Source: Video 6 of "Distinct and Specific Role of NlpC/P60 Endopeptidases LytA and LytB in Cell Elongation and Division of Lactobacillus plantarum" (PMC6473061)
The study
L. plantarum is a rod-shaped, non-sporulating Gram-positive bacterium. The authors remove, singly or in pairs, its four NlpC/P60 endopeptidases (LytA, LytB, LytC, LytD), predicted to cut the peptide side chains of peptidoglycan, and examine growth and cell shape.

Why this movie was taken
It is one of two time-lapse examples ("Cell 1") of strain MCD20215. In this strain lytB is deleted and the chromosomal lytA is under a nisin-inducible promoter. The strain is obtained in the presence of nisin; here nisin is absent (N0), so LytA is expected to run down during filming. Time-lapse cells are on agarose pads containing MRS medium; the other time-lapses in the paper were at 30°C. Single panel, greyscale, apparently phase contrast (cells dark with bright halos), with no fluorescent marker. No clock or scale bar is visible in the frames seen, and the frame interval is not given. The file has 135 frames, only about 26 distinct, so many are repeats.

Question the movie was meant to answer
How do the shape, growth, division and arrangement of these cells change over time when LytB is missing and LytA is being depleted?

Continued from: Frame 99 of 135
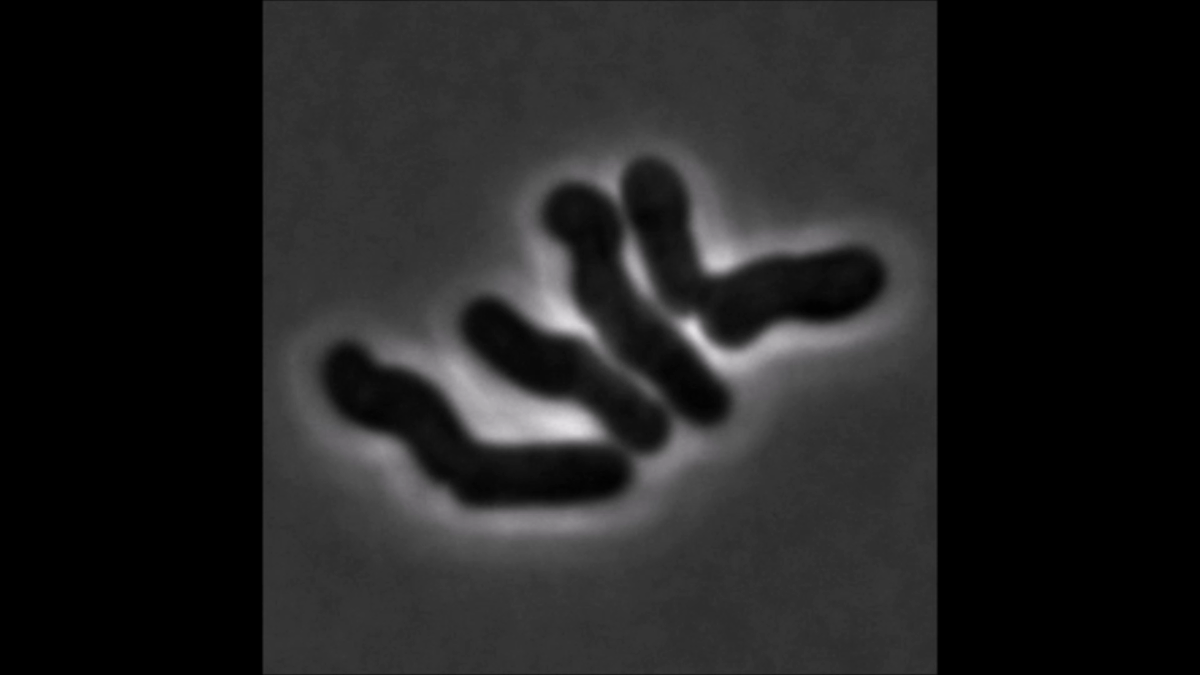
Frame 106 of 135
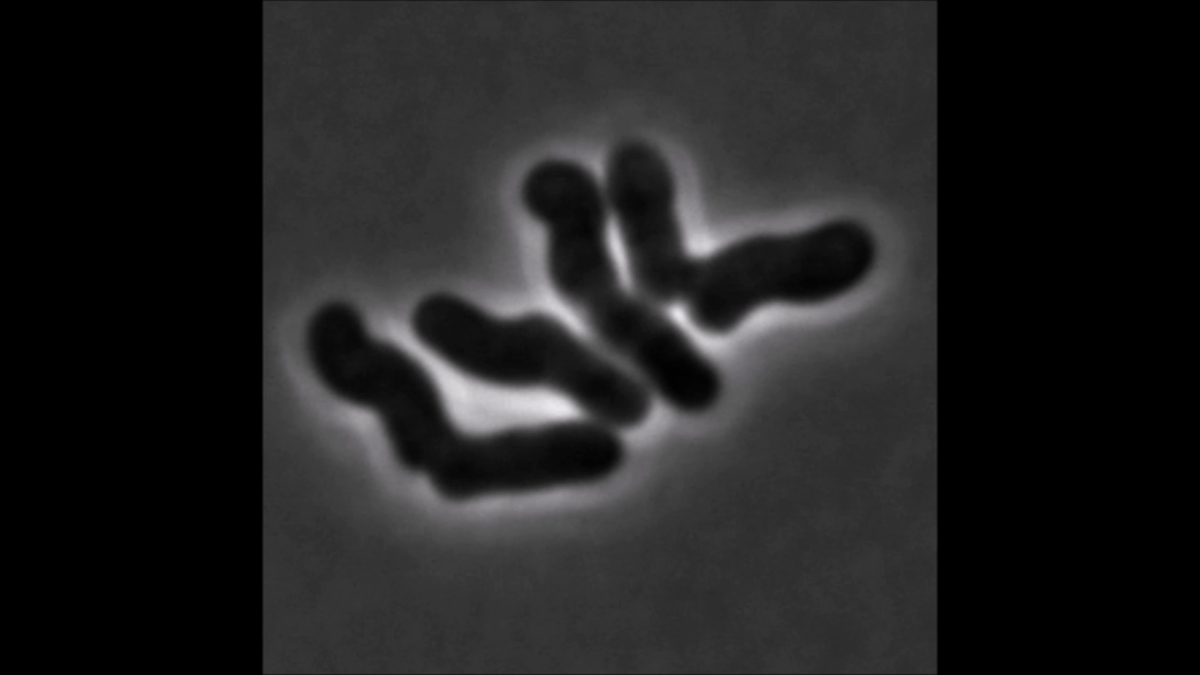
The lower outer cell continues splitting its septum, but more slowly after the abrupt opening. It folds by roughly another 15°, and the stepped notch deepens into a small cleft between two shoulders while the inner side stays joined. This confirms a division site and fits the one-sided opening seen before. The upper outer cell folds only slightly more and its bridge persists, so its daughters are not yet fully released.

The upper inner cell now probably has a third septum. It bends more sharply near mid-length, a paler band crosses it there, and the two halves are slightly offset, so that one forms a shoulder facing the upper outer cell. No open cleft is visible yet, and uneven wall growth or pressure from neighbours could add to the step.

Growth continues modestly. The lower inner cell becomes more sinuous, and the lower outer cell's far pole is set off by a deeper indentation. Patchy wall yielding, probably from falling LytA, is therefore spreading, yet no cell lyses.

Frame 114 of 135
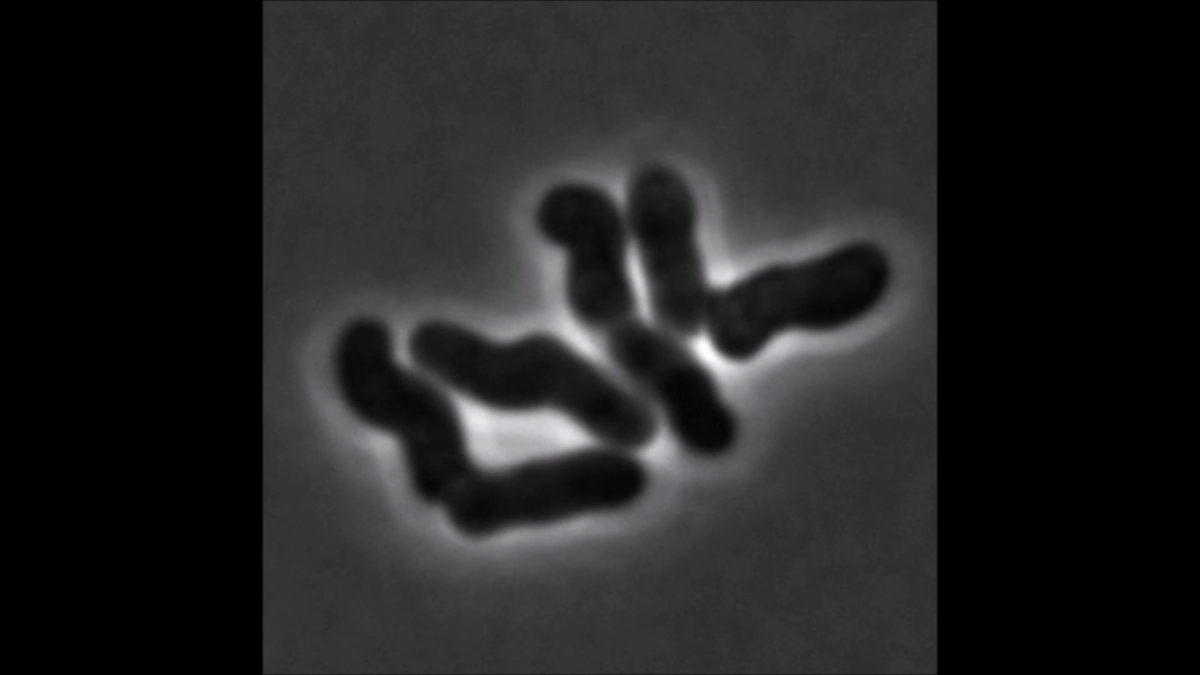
The upper inner cell now begins to split at a third division site. A cleft opens mid-length on the outer side of its bend, between a rounded shoulder and a narrower arm, at the paler band, which strengthens the septum reading. The daughter arm's free pole swings away from the lower inner cell.

Older sites keep maturing. In the upper outer cell the broad bridge shrinks to a narrow contact with a faint seam, and the near daughter gains a rounded new pole; separation may be almost complete, so the long-lived bridge reflects slow cutting rather than a block. The lower outer cell folds by a little over another 10°, bringing its far arm close to the lower inner cell.

Septal cutting thus continues in three lineages, by residual LytA or another hydrolase such as Acm2, which is required for the last step of daughter separation in this species (PMC3533731). Sidewall shape keeps worsening: the upper inner cell's knob now hooks sideways, consistent with patchy wall yielding. No cell lyses.

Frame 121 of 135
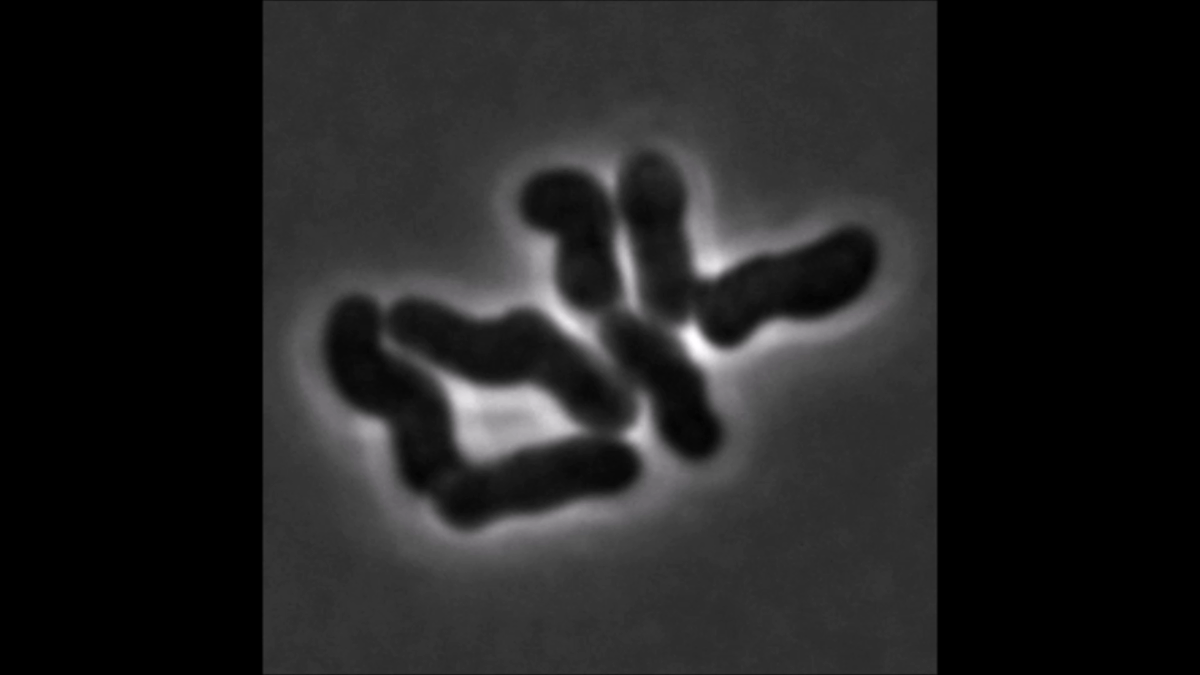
The newest split, in the upper inner cell, advances: its hook-ended daughter now has a rounded new pole and meets its sister only at a small corner. Septal cutting therefore persists despite falling LytA, through residual enzyme or another hydrolase. The lower outer cell also keeps folding, by roughly another 13°, to about a right angle, whereas the upper outer cell's fold holds still. Both pairs still touch at narrow, faintly seamed contacts; whether wall links remain is unresolved.

The clearest new shape change is in the upper inner cell's other daughter, which kinks near mid-length as its free half swings outward. A shoulder faces one hollowed flank, but with the previous split just advancing, uneven sidewall yielding seems likelier than another division. Its more even contrast also suggests that it settled flatter, which could exaggerate the bend.

The hooked end extends sideways, consistent with locally excessive wall expansion. Continued growth and the folding of the lower outer cell bring that cell's far pole against the lower inner cell. That inner cell remains long and humped without a clear cleft. No cell lyses.

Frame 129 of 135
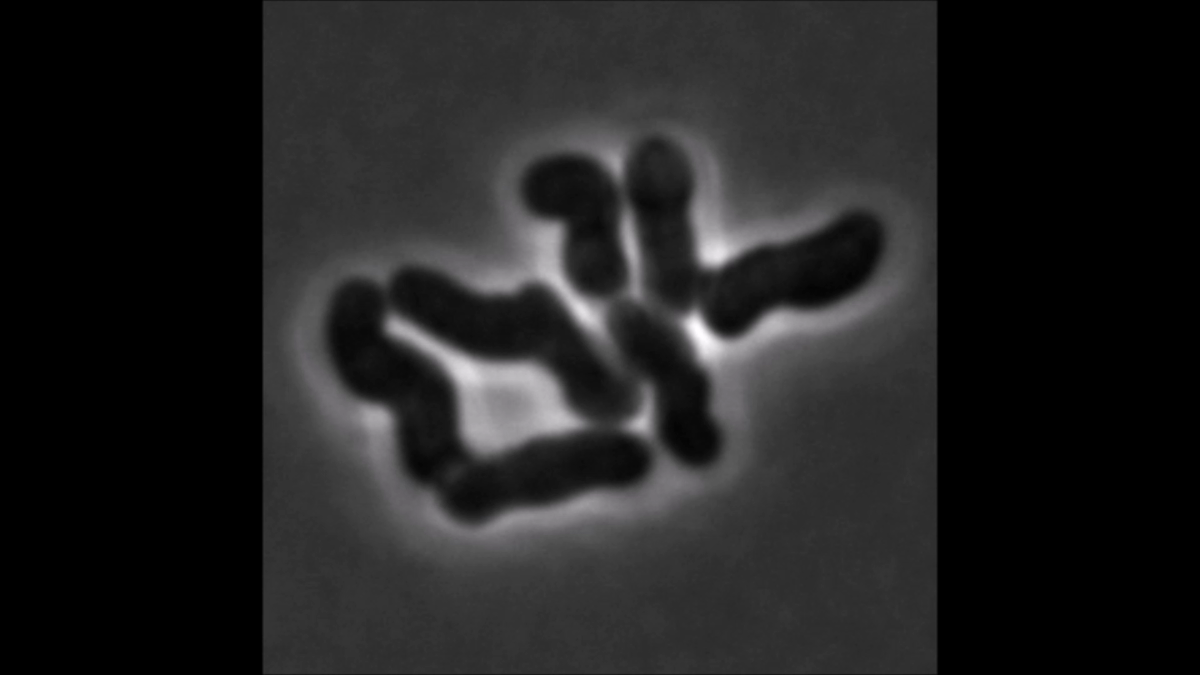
The lower inner cell probably begins to open a mid-cell division site, making it the fourth lineage to do so. Its central hump sharpens into a step between a flattened flank and a rounded shoulder, and the hinge-far half turns by roughly another 10–15° while the inner side of the bend stays continuous. This matches the first stage of the earlier one-sided splits, so the central bulge may partly have been this site developing. Mechanical load could also contribute: these daughters form a nearly closed ring, and their continued elongation would push the lower inner cell to arch outward, as its widening gap from the lower outer far daughter suggests.

The upper inner cell's free daughter kinks slightly more, still without a clear cleft. The older pairs fold only a few degrees more, but the seams at their contacts become paler, so separation there still creeps forward. The hook hardly changes. The upper outer cell's swollen near pole is now clearly paler than the neck behind it, from tilt out of focus, lower density or perhaps a septum near that pole; phase contrast cannot tell. Several cells lengthen by a few percent, and the absence of lysis shows that LytA depletion is still accompanied by distorted shape rather than wall failure.

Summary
L. plantarum rods must insert peptidoglycan, cut old bonds so the wall can expand under turgor, and split septa to release daughters. Here LytB is missing and LytA should be running down. Two bent rods at frame 1, already up to a fifth slimmer around their bends, become four by frame 46, as their division sites open on one side and the sisters fold into a zigzag. The original end-to-end contact slips apart by frame 31, as wild-type sisters also do.

The four cells keep elongating, in total by roughly 5% per recorded image without slowing, and start another round of division at different times. Splitting appears in the upper outer cell from about frames 61–69, the lower outer at 99, the upper inner at 106–114 and probably the lower inner at 129. Several sisters stay in contact, so late separation looks slow.

Polar swellings appear from about 69–76, outlines are clearly uneven by 84, and by 106–129 cells are sinuous, knobbed or hooked. No cell lyses, though one swollen pole turns paler. Patchy sidewall cutting as LytA falls is a plausible cause, while residual LytA or another hydrolase probably splits the septa.

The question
The movie answers partly. The cells start as bent, slightly tapered rods and become strongly distorted by 106–129. Growth and division continue throughout, and lysis or full rounding is not seen. The cells arrange themselves as folded pairs, then as a crowded cluster with persistent sister contacts (106, 129).

Companion movies help. Wild-type rods stay straight and constrict from both sides. Cells lacking only LytB keep fairly straight, even rods in chains, though some sister pairs also fold into a V. Cells depleted of LytA alone bend, open a cleft on one side, pinch off small round cells at a pole, and later swell and pale. The bends and uneven widths here therefore look more like LytA loss than LytB loss, in line with the lost rod shape and misplaced septa of lytA mutants (PMC3533731). The second example of this same strain already contains rounded and pale cells at its start, so this one probably shows a milder or earlier stage. Only one or two movies represent each strain, LytA was not measured, no nisin-supplied control is available and the frame interval is not given, so the defects cannot be assigned firmly to LytA and growth cannot be stated per hour. Crowding and the initial bends also confound shape.

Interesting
1. Division sites repeatedly open on one side and hinge on the other (frames 16–46, 61–121), and the lower outer cell folds by about 45° within one image step at 99. Uneven cutting may weaken the septum until stress breaks it, although snap-like separation is rare among the Firmicutes surveyed (PMC4999543), and V-folding without LytB alone shows that hinging does not require LytA loss. The pattern is clear, the mechanism uncertain. Fast imaging of labelled wall in wild type and mutants, including an acm2 mutant, would test it.

2. Two facing sister poles from one earlier division, in the upper inner and upper outer cells, both become swollen above a neck (69–129); one grows into a hook, and the other becomes paler. Wall near young poles may yield abnormally, or a septum may be misplaced near the pole. Confidence is moderate to low, because another cell distorts near an older pole and tilt could cause the paleness. Pulse-chase with fluorescent D-amino acids, plus a membrane stain and LytA localisation, could show where wall is added and cut and whether a septum is there.

3. Sister cells split at different times: the lower outer cell opens at 99, its sister only around 129. The first divisions were unequal, leaving outer cells about 1.3 times as long as the inner ones, and both outer cells split before both inner ones, so size at birth is the simplest explanation. Unequal LytA, septal progress or crowding could add to it. The delay is clear, its cause uncertain with only four cells. A functional LytA fusion with lineage tracking, in well-separated cells, would help distinguish these.

